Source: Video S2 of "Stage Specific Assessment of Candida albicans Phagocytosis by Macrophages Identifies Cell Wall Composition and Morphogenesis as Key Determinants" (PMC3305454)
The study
The authors film macrophages together with the fungal pathogen Candida albicans and use image analysis to test how fungal viability, cell wall glycosylation and yeast or hyphal form bear on separate stages of phagocytosis, namely macrophage migration and engulfment.

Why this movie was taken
It is a representative high-magnification (×80) example of the standard assay with live C. albicans and the mouse macrophage line J774.1. The caption does not name the strain; it is probably the wildtype control (CAI4+CIp10). Green: fungal cells stained with FITC before being added. Red: LysoTracker Red, which stains acidic organelles of macrophages. The grey image is transmitted light. Single panel. In the standard assay, 3 fungal cells are added per macrophage immediately before imaging at 37°C, with one image per minute for 6 h. No readable clock is visible in the frames supplied; the last one looks almost the same as the first, so playback may loop or restart. Scale bar 10 µm.

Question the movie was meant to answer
How do live C. albicans and macrophages behave over several hours together, and what becomes of each?

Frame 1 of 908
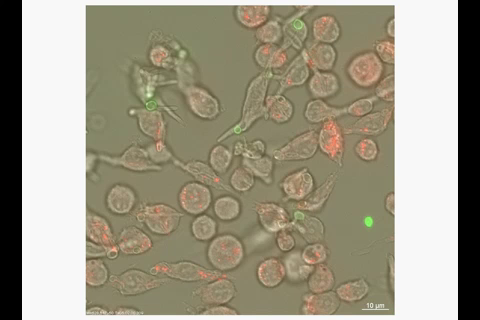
J774.1 macrophages are phagocytes that crawl to microbes, bind surface sugars such as mannans and β-glucans through receptors, and wrap them by actin-driven membrane extension. The resulting phagosome normally acidifies and fuses with lysosomes, and LysoTracker marks these acidic compartments. Live *Candida albicans* can answer at 37°C by switching from yeast to hyphae, whose tip growth can stretch or pierce the host cell. FITC labels only wall present at staining, so new hyphal wall should be unlabelled. The movie tests whether capture outpaces this growth.

The encounter already looks advanced, not freshly started. Some macrophages are round with scattered acidic puncta, but others are drawn into spindles, and several hold or adjoin ring-shaped bodies, some with slender tubes, probably yeast mother cells with hyphae. A few FITC-ringed mother cells sit at the ends or junctions of stretched macrophages, one beside a thin unlabelled process. Many of the presumed yeast rings lack FITC; acid quenching inside phagosomes could explain this, as could label loss or unstained daughters. One macrophage is packed with acidic organelles, so the population is uneven. A lone, solidly FITC-bright fungal cell lies free; its uniform stain might mean a dead, permeable cell. Since this frame resembles the last, it may be a late time point; engulfment itself has yet to be seen.

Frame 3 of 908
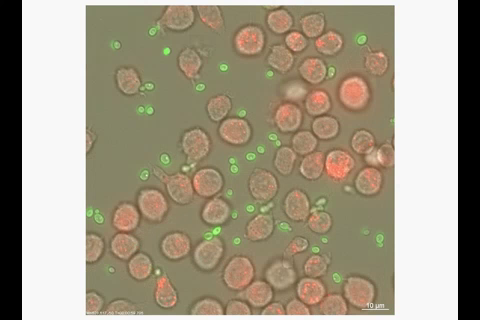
The assay is at its start: live *C. albicans* are still yeast, and the macrophages have hardly begun to capture them. This cannot follow from the previous frame, since hyphae do not turn back into free yeast in minutes, so that frame was a late time point shown out of order.

Nearly every yeast carries an FITC-ringed wall, several are paired or budding, and none shows a clear hypha. The later unlabelled rings therefore point to lost or quenched FITC, or to daughters, rather than unstained inoculum. Most macrophages are round, with scattered LysoTracker puncta. A few yeast touch a macrophage, and one macrophage extends a thin process toward a nearby yeast, possibly probing, but none is clearly engulfed. One macrophage is already packed with acidic organelles, so that loading reflects its prior state rather than fungal uptake. The spindle shapes seen earlier thus develop during the encounter, probably as internal hyphae stretch their hosts.

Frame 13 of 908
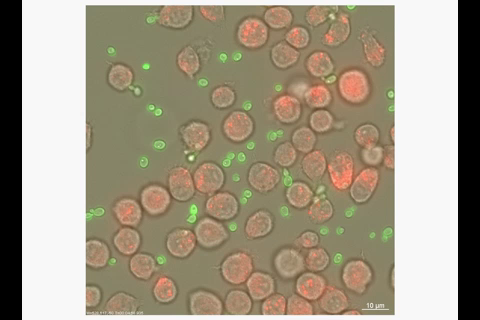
The macrophages are in the search-and-contact stage: over about four minutes, by the faint time stamp, they polarise, extend and retract, but none clearly internalises a yeast. The macrophage that was extending a thin process between two free yeast withdraws it within two to three minutes without gripping either, and both yeast stay free. Its neighbour already holds a different, pale yeast at its edge and keeps it, so reaching for prey does not commit a macrophage to capture, whereas firm contact can last. The heavily loaded macrophage also stretches toward a yeast pair, then draws back into an oval without reaching it. Its acidic organelles enter the advancing end, so LysoTracker here follows cell shape rather than a new phagosome.

Such reversals fit actin-driven protrusion and contraction, perhaps guided by fungal cues, though random probing is possible. Free yeast also move, but *C. albicans* has no motility, so fluid or macrophage tugging must carry them. Some yeast at macrophage edges look pale, probably from being lifted out of focus rather than acid quenching. Most remain FITC-ringed yeast or budding pairs, with no clear hypha yet.

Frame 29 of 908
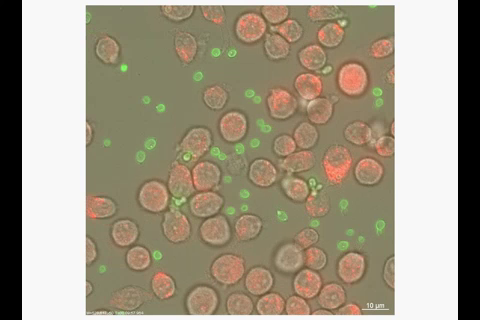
Capture has begun at several sites: over about five minutes macrophages turn contact into firm attachment and drag yeast toward themselves, though complete engulfment is not yet clear. Beside the heavily loaded cell, one macrophage becomes angular, puts a protrusion onto an FITC-ringed pair, then elongates with a pale body, probably that pair, held at its tip. An isolated macrophage draws a pale yeast from the end of a thin process to its body. Neighbouring macrophages also close around a budding cluster, so they may share or compete for one target. Receptor binding coupled to actin protrusion and contraction probably provides the grip and pull.

Some pale yeast held by macrophages regain clear FITC rings, which supports defocus over acid quenching. No distinct LysoTracker ring surrounds captured yeast, so phagosome acidification is not shown. The heavily loaded macrophage keeps acidic organelles in its extending end. A few free yeast show small projections, possibly buds or early germ tubes, but no clear hyphae.

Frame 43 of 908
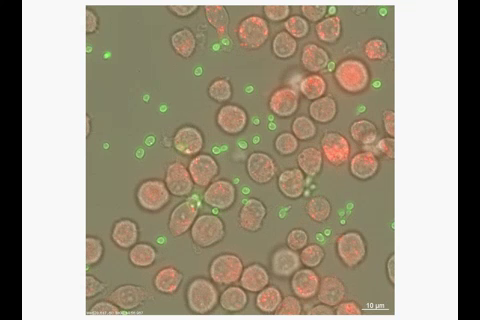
One macrophage completes engulfment, the clearest uptake so far. It first holds an FITC-ringed yeast in a bulge that closes around it like a cup, then shortens and rounds until the yeast lies within its outline, over several minutes by the faint clock. Actin probably drives the cup and contraction the inward pull. The yeast's FITC dims and looks mixed with LysoTracker signal, so acidification is possible, but overlying organelles or defocus could explain this and no distinct acidic ring is visible.

Elsewhere capture is slower. A macrophage sends a long process, with acidic organelles inside, to a yeast and draws it partway back. Another narrows into a spindle whose tip already encloses a pale yeast ring from a budding cluster, with acidic puncta beside it, while the rest of the cluster stays outside. Its prey shows no hypha, so not every spindle needs an internal hypha, as I earlier suggested. Beside a second cluster, one macrophage pulls away while another points toward it. The heavily loaded macrophage retracts and rounds without uptake. A few yeast bear short projections, but no clear hyphae are visible.

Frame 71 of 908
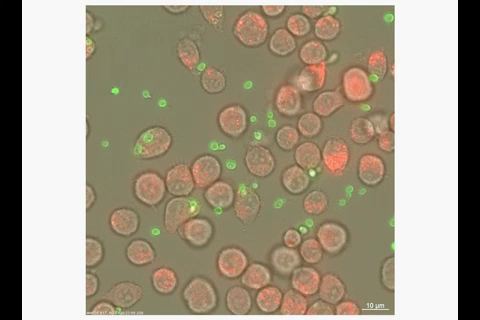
Macrophages have moved from holding yeast to taking them in, and one gives the first good sign of rapid phagosome acidification. At the top edge, the macrophage that had sent out a long process draws a yeast pair into its tip and carries it away. The two FITC walls fade to pale rings one after the other within about five minutes, beside LysoTracker puncta, while free yeast nearby stay bright and the rings stay sharp. FITC weakens at low pH, so acid quenching explains this better than bleaching or defocus.

The isolated macrophage that completed the first uptake goes on to a second meal. It crawls to a neighbouring pair, covers them with a thin leading edge, then draws together into a smooth oval with both yeast at its front end, over roughly ten minutes. One uptake therefore does not stop it migrating, and probably the same actin machinery serves crawling and engulfment. Its two rings stay bright, so these fresh phagosomes have probably not acidified much yet.

Another macrophage reaches a small cluster, whose yeast are jostled out of focus before some appear inside its tip near acidic puncta. Two macrophages converge on a single yeast, supporting competition, while another extends toward a yeast and misses. A few free yeast look longer, possibly early germ tubes or buds.

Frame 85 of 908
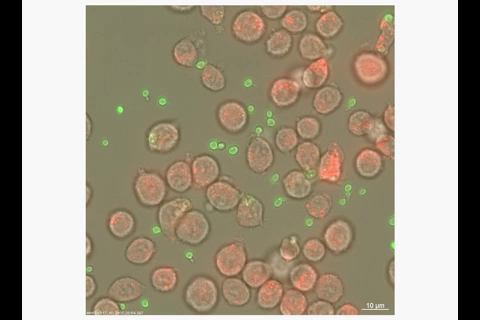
Two processes now run in parallel over about five minutes by the faint clock: more engulfed yeast probably enter acidifying phagosomes, while free *C. albicans* begin to germinate. FITC dims on yeast inside several macrophages, including the isolated one with two yeast and the one flanking its round neighbour, where the bright wall gives way to faint rings with an orange tint. Free yeast stay bright, so general bleaching is unlikely. Acid quenching, as in the top-edge pair, fits these internalised cells better than defocus, though no clean LysoTracker ring confirms acidification.

At the right edge, a macrophage closes over a yeast at its rear, then stretches away toward another, carrying the dimmed first meal behind and acidic organelles into its advancing part. Elsewhere, two macrophages still pin one yeast between them without either swallowing it.

Several free yeast now bear thin, weakly labelled projections, one clearly tube-like, probably germ tubes whose new wall formed after staining.

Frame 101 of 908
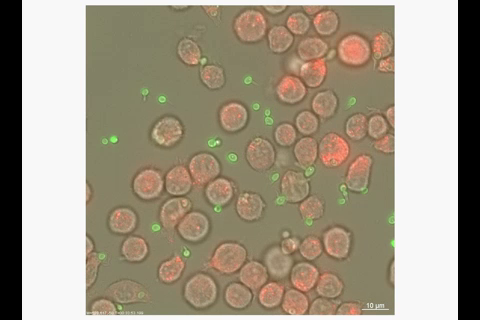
Macrophages now finish engulfment quickly, and the fate of the fungal label suggests acidification follows within minutes. Over about five minutes, the oval macrophage with a yeast at its tip draws it inside while FITC is still bright, and the signal then falls to a pale ring within a minute or two. A flattened macrophage near the lower edge does the same. The walls stay sharp in transmitted light and free yeast remain bright, so acid quenching explains the loss better than defocus or bleaching, though LysoTracker still forms no clear ring.

The heavily loaded macrophage rounds up with a pale yeast-like ring inside its lower edge, probably taken from the cluster it adjoined; its crowded acidic organelles apparently did not prevent uptake. Its neighbour shifts from round to elongated and crawls onto another yeast group. Two macrophages still share the pinned yeast above. Free yeast keep thin, weakly stained germ tubes, so fungal growth continues outside.

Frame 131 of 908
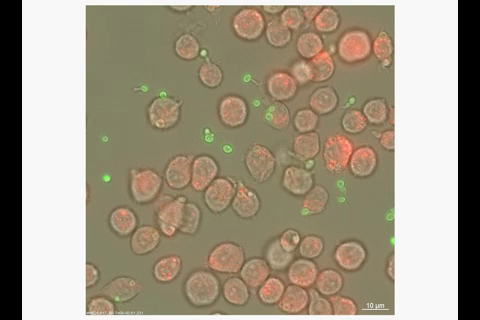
Phagocytosis is at its busiest, and *C. albicans*' germination is overtaking it only outside the macrophages. Over about ten minutes by the faint clock, a small round macrophage polarises, crawls to a free yeast group and spreads a thin leading edge over the pair within a few minutes. It then draws in around them, their FITC still bright. Several neighbours finish earlier uptakes, and their yeast fade to pale rings within minutes while free yeast stay bright, which again favours rapid acidification. Two macrophages take yeast that already bear a short tube, so early germination does not prevent uptake.

Thin straight lines now cross both of these fed macrophages, appearing minutes after the tube-bearing yeast went in, and a stiff stub pushes out the edge of the isolated macrophage that fed first. They are probably internal germ tubes, though membrane folds could look similar. Outside, the tubes of uneaten yeast lengthen without FITC, as expected for new wall. The solidly stained cell drifts and forms none, consistent with death. The yeast pinned between two macrophages remains unswallowed, so competition can stall capture.

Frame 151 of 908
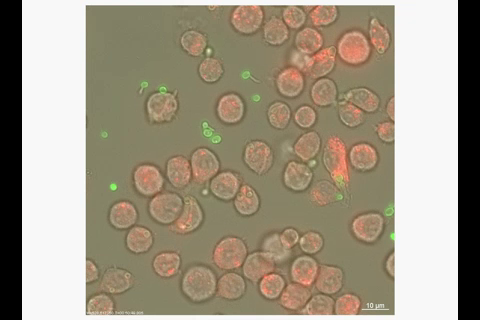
Germinating *C. albicans* is still being captured, and one target is now contested by the heavily loaded macrophage, which had earlier retracted. Over about seven minutes by the faint clock, it polarises, elongates onto a tube-bearing pair and covers the nearer yeast, its acidic organelles massing behind that contact. The macrophage below first finishes a yeast at its opposite end, whose FITC fades within minutes, then extends to the pair's other yeast. It thus reverses polarity to feed again, and the pair is pulled on from both sides.

The two yeast inside the small round macrophage also dim from bright walls to pale rings while free yeast stay bright, again favouring phagosome acidification. In a crescent-shaped macrophage, LysoTracker signal lines a rod beside a yeast ring, probably an internal germ tube with acidic organelles against it; another cell has acidic signal around two yeast. Acidification may therefore not stop germination, which in other work begins inside acidic phagosomes [PMC6134096]. Free yeast keep their tubes, and the pinned yeast remains uneaten.

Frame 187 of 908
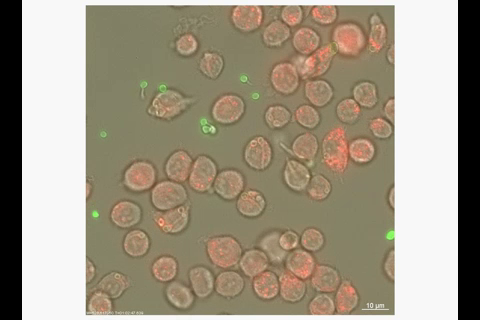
Engulfed *C. albicans* keep growing inside macrophages and begin to deform them. Over about twelve minutes by the faint clock, the isolated macrophage that fed first turns from round to pointed: LysoTracker lines rods running from its yeast rings, and on the far side its edge is pushed out into a stiff projection that lengthens to about 5 µm, probably by a growing hypha. Two others show yeast rings with straight lines running almost across the cell, now too consistent for membrane folds. In the crescent-shaped macrophage, LysoTracker forms a ring at one yeast, the clearest evidence yet of acidification, beside a cell whose tube persists.

The contested pair is settled within minutes: each macrophage takes one yeast, whose FITC fades, and the heavily loaded cell ends with pale rings inside. Near the upper edge, the trapped yeast, whose tube already entered the lower of its two captors, is drawn into that cell within a few minutes and loses its FITC, and the two macrophages separate. Another, beside the loaded cell, stays pinned while a rod running back from it, about 10 µm long and probably its hypha, grows clearer.

A large round macrophage, with no visible yeast, elongates and splits in two within about five minutes: this line keeps proliferating during the encounter.

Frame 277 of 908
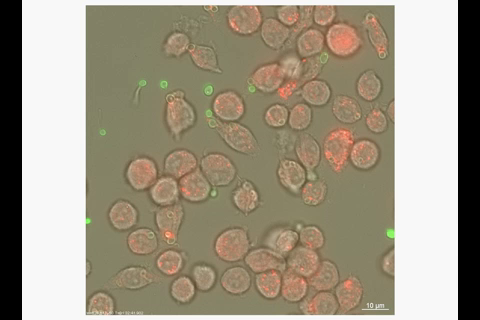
Fed macrophages keep hunting over half an hour, the fungus grows inside and outside them, and one captured yeast shows that phagosome acidity is not secure. At the tip of a macrophage wedged between neighbours near the top, the yeast starts as a pale ring; its FITC then returns and fades at least four times, often from one minute to the next, while its wall stays sharp and nearby free yeast stay bright. Its phagosome probably leaks and re-acidifies, or never fully seals; in other work, hyphal growth causes such repeated pH flashes [PMC6134096]. The host narrows, its acidic organelles mass at the opposite end, and parallel lines run back from the yeast, probably an internal hypha.

Other spindles differ. One macrophage that already holds two yeast elongates toward the free germinating cluster and grips a member with its tip, whose FITC dims, so migration shapes this one at least in part. The macrophage that fed first is instead drawn out between yeast rings bulging at one end and a point at the other, along LysoTracker-lined rods. A round macrophage extends a point onto a tube-bearing yeast, whose FITC drops only in the last minute, too briefly to show sealing.

The rod beside the central macrophages disappears; one of them now tapers down to the pinned yeast, so it may have drawn the hypha in. Outside, an uneaten yeast lengthens its unlabelled tube.

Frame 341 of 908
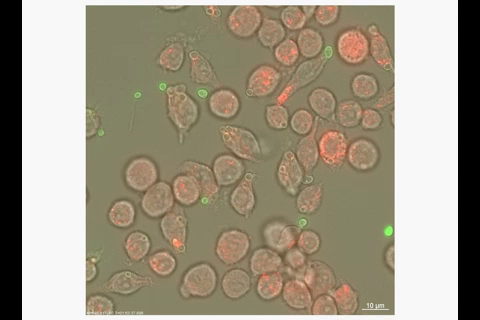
Macrophages resolve several stalled captures over roughly twenty minutes, while *C. albicans* that escapes uptake extends its hypha. Above the centre, a macrophage holding a pair at its edge keeps one yeast there and draws the other deep inside. The edge yeast regains FITC after its brief drop, then fades to a lasting pale ring; the inner one dims more slowly as acidic organelles become more prominent, consistent with phagosome acidification. The macrophage gripping the germinating cluster ends with pale rings packed in its tip. The yeast long pinned beside the loaded cell stays bright once in focus, then fades within about four minutes, so a seal has probably formed at last.

The neighbour above the centre is the counterexample. Its tip yeast goes on switching, pale for about seven minutes and then bright again, so its compartment still opens or leaks. It lengthens into a spindle with its acidic organelles massed at the far end, and parallel lines run along it from the yeast, so an internal hypha probably stretches it. The pinned yeast's host shows similar lines in its neck and grows a thin process at its other end, perhaps around the hypha seen earlier beside it. Outside, the free yeast's unlabelled hypha grows from about 11 to 14 µm.

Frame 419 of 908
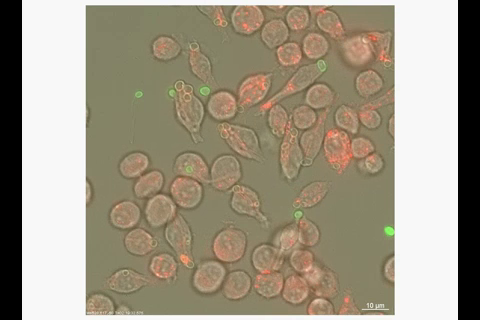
Engulfed *C. albicans* keeps growing inside acidic compartments while the macrophage line keeps proliferating, over about 26 minutes by the faint clock. In the host of the long-pinned yeast, a straight line lined by LysoTracker now runs from the dimmed yeast through the cell toward its thin process. It is probably a hypha in an acidic phagosome, and it probably shapes that process. A neighbour carrying several yeast rings also becomes spindle-shaped: LysoTracker-lined rods run along it and tube-like tips push out its ends, so hyphae probably stretch it too.

Two round macrophages, one beside the heavily loaded cell and one in the lower-left group, lengthen, pinch and split in two, with no yeast visible in either beforehand.

The bright-tipped spindle's prey still fluctuates in FITC without settling to a pale ring, so its compartment stays unstable or unsealed. Another macrophage draws an edge yeast within its outline, yet FITC persists, so sealing is unproven. Outside, the free yeast's unlabelled hypha lengthens further.

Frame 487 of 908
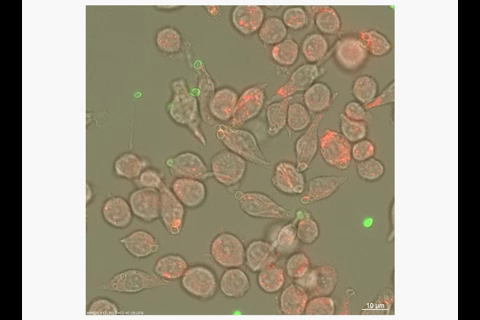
Phagosome acidity proves reversible, and the macrophage that fed first begins to fail, over roughly twenty minutes. At the upper left, this cell's LysoTracker signal falls by nearly half within a few minutes, about two and a half hours into the encounter, while a neighbouring round macrophage keeps its own. It then turns from a smooth spindle with a forked tail into a ragged, rounded body with one stiff tail. Its yeast rings stay pale, so some acidity may remain; the hyphae that stretch it are a plausible cause. Beside it, a yeast with a pale ring at a macrophage's tip regains FITC. Leakage or neutralisation of its phagosome, or release outside, could explain this, though focus may contribute.

The bright-tipped spindle, my counterexample, finally draws its yeast within its outline. FITC fades, flashes once more and then disappears while free yeast stay bright, so the phagosome has probably settled into acidity. A thin, straight process grows out beside that yeast to more than 10 µm, either a hypha leaving the host or a membrane protrusion. The other doubtful yeast, still FITC-labelled, shifts to its macrophage's edge, which favours surface attachment.

The spindle with several yeast shortens into an oval crossed by LysoTracker-lined rods, so an internal hypha need not keep its host stretched. Outside, the free hypha lengthens to about 20 µm, until its tip reaches a macrophage.

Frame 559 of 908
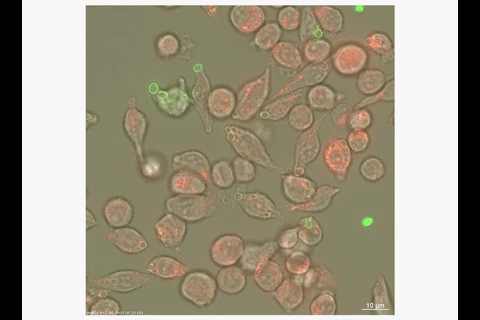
One macrophage meets the free hypha and takes it in along its length, while the macrophage that fed first loses its remaining acidity, over about 24 minutes by the faint clock. At the left, the macrophage near the hyphal tip lengthens along the tube to the mother yeast, whose FITC quickly fades to a pale ring. The host stays a spindle with the ring at one end, so the swallowed hypha probably sets its shape, and a long hypha outside is no guarantee of escape.

The failing upper-left macrophage, which holds several yeast, shrinks into a ragged body with almost no LysoTracker signal. Diffuse FITC fills it first, then its pale-ringed yeast brighten. Loss of acidity throughout the cell would explain this, perhaps with shed label. Stiff, tube-like projections stick out of it, so fungal damage is a plausible cause, but whether a hypha has pierced its membrane is not resolved.

The FITC-bright yeast at a neighbouring macrophage's tip finally fades, suggesting sealing. A round macrophage near the centre divides.

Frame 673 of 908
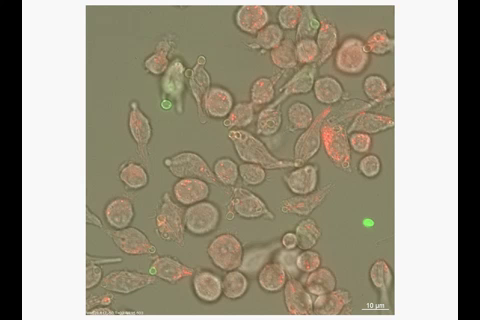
Loss of control spreads to a second fed cell, while others keep acidifying prey and one tries to divide, over about 38 minutes. The diagonal spindle above the centre fills with diffuse FITC within about two minutes; its LysoTracker puncta then dwindle to a faint remnant. This resembles the upper-left cell's sequence, so lost acidity with shed label may mark a failing host, but this cell keeps its outline. A straight tube becomes clearer as the body shortens, making hyphal damage plausible, though I see no piercing.

Beside the first failed cell, a spindle's tip yeast, FITC-bright for most of an hour, fades late, flashes once and fades again. A second yeast moves from the failed cell's edge to this spindle and behaves alike, so a living macrophage probably takes over prey from a failed one and acidifies it unsteadily. In the lower-left group, a pale yeast at another macrophage's tip regains FITC without that host losing its LysoTracker signal, so escape or phagosome leakage can be local.

Near the centre, a spindle with yeast at both ends and rods along its length pinches in the middle. Each half keeps a yeast, but a bridge still joins them about twenty minutes later, so division is not complete. The host of the long-pinned yeast survives, massing acidic organelles in its far tip.

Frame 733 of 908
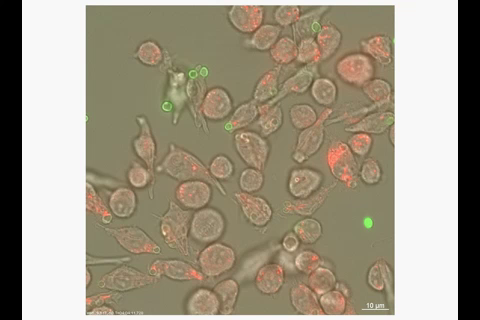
Phagosome acidity is now failing repeatedly, and in some hosts it recovers, over roughly 20 minutes. In the lower-left group, the yeast that had regained FITC dims again within about two minutes and then lies against LysoTracker signal. A pale yeast in a multi-yeast macrophage nearby also brightens for a minute or two and fades without host collapse. Transient leakage followed by resealing and re-acidification would fit; in other work, phagosomes around growing hyphae flash repeatedly before they rupture for good, and neither event need lyse the macrophage within hours [PMC6134096]. Focus may add to the brief changes.

Elsewhere the loss persists. Beside the first failed cell, a thinned macrophage with almost no LysoTracker holds two newly FITC-bright yeast. At the right edge, another loses most of its LysoTracker signal as its yeast brightens, so failure is probably spreading. In the centre, the two halves of the pinched spindle stay in contact, and the tip yeast of one brightens abruptly.

The diagonal spindle keeps its outline and a few acidic puncta, so its failure is not complete. The multi-yeast host retracts its long tail but still contains rods, while the heavily loaded macrophage remains acidic.

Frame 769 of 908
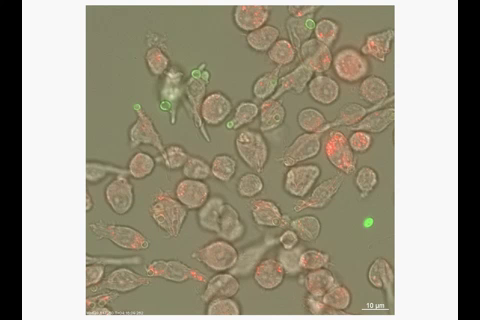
Phagosome control is diverging between macrophages: some keep losing acidity, others regain it, and proliferation continues, over about 12 minutes by the faint clock. In the central group, one host's two pale yeast brighten together in FITC, then largely fade again within a few minutes while its LysoTracker signal persists, which fits transient leakage followed by re-acidification. The two joined halves of the pinched spindle beside it differ: in each the yeast stays FITC-bright after brightening while the acidic puncta dwindle, so their compartments may be failing together.

At the left, the spindle that swallowed the long free hypha shows its mother yeast turning FITC-bright within about a minute, after more than an hour as a pale ring, and then broadens; its phagosome has probably leaked. In the lower-left group, a large round macrophage with no visible yeast pinches and divides. Above it, a long macrophage with LysoTracker-lined rods pinches into two bodies, possibly another division.

The first failed cell remains collapsed with its yeast bright, suggesting irreversible loss.

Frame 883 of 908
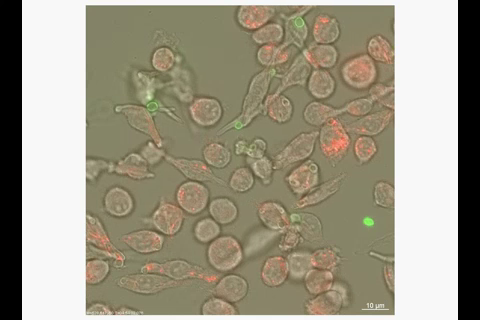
Macrophage failure becomes structural over nearly 40 minutes, but survivors still control their prey. In the centre, the oval multi-yeast macrophage collapses within about six minutes; a clump of yeast-like rings then emerges beside its shrunken remnant and regains weak FITC, consistent with lost acidity and perhaps fungal release. The upper-left cell's thinned neighbour also breaks into pale remnants, and the first failed cell's FITC-bright yeast is left with slender, probably hyphal, tubes. Lower down, another macrophage becomes a transparent shell, and LysoTracker fades from the rods inside it as FITC strengthens at its edge. Fungal damage is likely, though no rupture is resolved and other death pathways remain possible.

Above the centre, the two joined halves merge back into one spindle with FITC-bright prey at both ends and almost no LysoTracker, about an hour after they began to part. Cytokinesis has failed; in other work this happens in about a third of J774.1 divisions with live *C. albicans*, always with hyphae spanning both daughters [PMC3430961]. A tapered process then grows about 8 µm beyond one tip yeast.

By contrast, the left spindle's tip yeast loses its FITC, suggesting re-acidification, and the heavily loaded macrophage keeps its acidic organelles around pale yeast rings. A solidly stained fungal cell still makes no hypha, consistent with death.

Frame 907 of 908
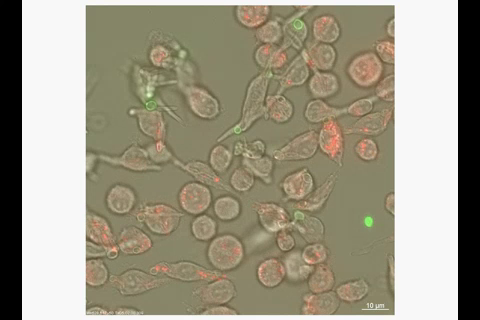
The encounter ends with no single winner: over roughly eight minutes, surviving macrophages keep moving and acidifying around *C. albicans*, while failed hosts do not recover. The transparent shell and the collapsed central cell still lack LysoTracker, and their yeast keep some FITC, so these losses look lasting. Nearby, two ragged macrophages instead round up with acidic puncta intact, so a ragged outline alone does not mean death.

In the lower-left group, a round macrophage lengthens until a yeast ring at one end and a straight line spanning the cell become plain; an internal hypha probably guides or stretches it. The left spindle shortens around a LysoTracker-rimmed compartment at its tip, supporting continued acidification. The heavily loaded macrophage narrows without losing acidity, though a ring at its upper end gains a faint FITC tint.

A round macrophage also stretches toward the upper-left remnants, possibly to clear them, but no uptake is seen. This end state matches the opening frame, confirming that frame was late.

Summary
J774.1 macrophages crawl to *C. albicans*, bind it, probably through receptors for wall sugars, and engulf it by membrane extension and contraction. Its FITC then usually dims within minutes while free yeast stay bright, probably because phagosomes acidify. Live fungus answers with hyphae. By the faint clock the run lasts about five hours at one image per minute; frame 1 is a late frame out of order.

Macrophages searched at first, dragged yeast in from about 10 minutes, and engulfed most by about an hour; FITC-bright objects fell from about 30 to 8. Uneaten yeast bore clear tubes by about 28 minutes. From about 40 minutes tube-like lines appeared inside hosts, some later lined by LysoTracker, and by an hour one had pushed out its host's edge. Many hosts became spindles, partly from internal hyphae and partly from migration. From about 65 minutes one phagosome's FITC flickered. The first-fed host began to lose LysoTracker at about two and a half hours and had almost none by three, when another macrophage had taken in a long free hypha. More failures followed. Several macrophages with no visible yeast divided, but one fed cell pinched and then merged back.

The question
The movie answers partly. Macrophages migrate, engulf several yeast in succession and probably acidify them (frames 47–151), clearing nearly all free yeast by frame 559. *C. albicans* survives uptake at least in part, since tubes grow in hosts (frames 131–187) and persist to frame 907. Macrophage fates diverge: some hold prey in acidic compartments, some divide (frames 187, 419, 559, 769), one fails to complete division (frames 611–815), and some collapse without LysoTracker (frames 445–559, 733, 883, 907).

It does not show whether hyphae killed those hosts, because no piercing is resolved and there is no death marker. Nor does it show how many fungi died. One untreated movie cannot test viability, glycosylation or morphology.

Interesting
1. FITC on captured yeast returned and faded again while hosts kept LysoTracker. In one spindle it did so at least seven times between frames 187 and 341, while a free yeast measured from frame 265 stayed constant and the swings did not follow image sharpness; others flashed at frames 669–673 and 757. Phagosomes may leak and re-acidify, as pH flashes show in other work [PMC6134096]. Fairly sure of the flicker; its cause could also be a phagosome left open around a long hypha, as described elsewhere [PMC5897098]. Test with ratiometric pH dyes, z-stacks, an impermeant wall probe and galectin-3, comparing yeast-locked mutants.

2. A fed spindle with yeast at both ends pinched, stayed joined for about an hour and merged back (frames 611–815), while cells without visible yeast divided cleanly. Hyphae spanning both daughters are known to block cytokinesis [PMC3430961]. Sure of the merging, less sure of the hypha. Test with nuclear and tubulin markers, and hypha-defective fungi.

3. Failing hosts filled with diffuse FITC-channel signal as LysoTracker ran out (first-fed host, frames 529–559) or before its last puncta dwindled (diagonal spindle, from frame 617). This could be label shed into a de-acidified cell, or autofluorescence of dying cells. The sequence is fairly clear, its cause uncertain. Test with unstained fungi, a death dye, candidalysin mutants and pyroptosis inhibitors.

